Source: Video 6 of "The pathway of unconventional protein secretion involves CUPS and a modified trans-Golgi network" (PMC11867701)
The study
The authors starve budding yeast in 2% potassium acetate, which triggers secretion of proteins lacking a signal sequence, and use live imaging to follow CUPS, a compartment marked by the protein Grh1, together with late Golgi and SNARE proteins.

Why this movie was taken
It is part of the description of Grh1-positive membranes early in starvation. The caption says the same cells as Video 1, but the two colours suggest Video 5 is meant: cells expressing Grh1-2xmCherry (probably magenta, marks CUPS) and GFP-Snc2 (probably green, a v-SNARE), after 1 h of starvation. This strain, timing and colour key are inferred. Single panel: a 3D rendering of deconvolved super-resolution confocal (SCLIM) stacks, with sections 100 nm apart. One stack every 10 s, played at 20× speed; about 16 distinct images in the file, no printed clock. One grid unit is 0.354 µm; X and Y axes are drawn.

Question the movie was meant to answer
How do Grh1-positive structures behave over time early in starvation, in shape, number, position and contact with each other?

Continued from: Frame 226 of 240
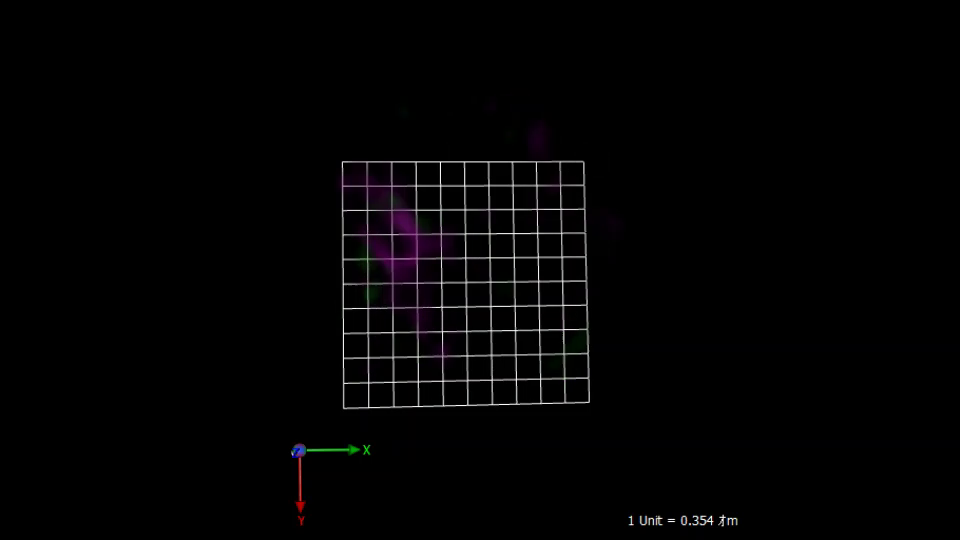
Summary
In other work, starved yeast moves Grh1 from early Golgi membranes and ER exit sites to CUPS (PMC4868542), while Snc2 cycles between the plasma membrane, endosomes and late Golgi. Assuming the inferred labels, this cell kept rearranging both membrane sets over about 150 s. Times count from the first stack.

Grh1 began in one body of about 1.2 by 1 µm, which shifted and changed outline until 20 s while losing about half its signal. By 30 s Grh1 lay in separate, smaller pieces. A modest patch persisted to 60 s and was dispersed at 70 s, with little further loss of total Grh1. Bright Grh1 was back at 90 s and occupied two substantial bodies at 100 s, as visible Grh1 more than doubled. These remodelled by 110 s. Compact bodies appeared again at 120 to 140 s, and a dim, branched array at 150 s.

Snc2 membranes gathered, opened and vanished just as quickly, often beside Grh1 and occasionally overlapping it. Visible Snc2 fell by almost 90% by 140 s and was nearly gone at 150 s. It fell much less in three other fields of this strain, so bleaching at their pace would not explain it; changing depth or signal probably contributes. A peripheral Snc2 spot holding its site to 140 s, apart from a gap at 90 to 100 s, argues against lateral whole-cell drift but not against changes in depth.

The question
The movie answers this partly. Early in starvation, Grh1 structures are plainly dynamic in this cell, and no single shape or position lasts. One large body (frame 1) becomes separate pieces (frame 46), two bodies (frame 151) and a branched array (frame 226). Apparent shifts are often 0.3 to 1.1 µm per 10 s. This restlessness is not universal: in other movies of the strain, also at 1 h and 10 s intervals, one large Grh1 body stays recognisable for 150 s (Video 16), and another can be followed until it becomes two at about 80 s (Video 7), with typical shifts of only 0.1 to 0.3 µm. Grh1 and Snc2 lie close or overlap slightly (frame 91), and an Snc2 body sits between two Grh1 bodies (frame 151), but these arrangements change by the next stack or two. Individual structures here cannot be followed with confidence through 10 s gaps, so fission, fusion and true contact remain unproven. One cell, without an unstarved control, cannot show that starvation causes this.

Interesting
1. Grh1 disperses by 70 s and bright bodies are back by 90 to 100 s. CUPS may be a reversible cluster of smaller membranes; in other work, early CUPS are collections of vesicles and tubules (PMC4868542). I am fairly sure of the dispersal, since the total changed little, but unsure that the same Grh1 regathered, since the visible total then more than doubled. Stacks every second, with total Grh1 measured through the whole cell, would separate clustering from changes in depth; photoconverting one body would show whether its own membrane returns.

2. Grh1 forms arms around a darker gap at 150 s. This could be a fenestrated sheet or tubules opening from compact bodies, or small elements aligned in projection. My confidence is low, because the signal is dim and seen once. Correlative electron tomography would distinguish these.

3. One Snc2 spot holds the same place near the cell edge while other Snc2 membranes rearrange. It nearly disappears at 90 to 100 s, as bright Grh1 appears nearby, then is back within about 0.15 µm at 110 s and stays to 140 s. It may be an anchored plasma-membrane or endocytic site that empties and refills. I am fairly sure of the fixed site, but unsure what it is or whether the gap is a change in depth. Co-imaging Abp1 and Sec3 would test endocytic and exocytic identities; latrunculin would test dependence on actin.

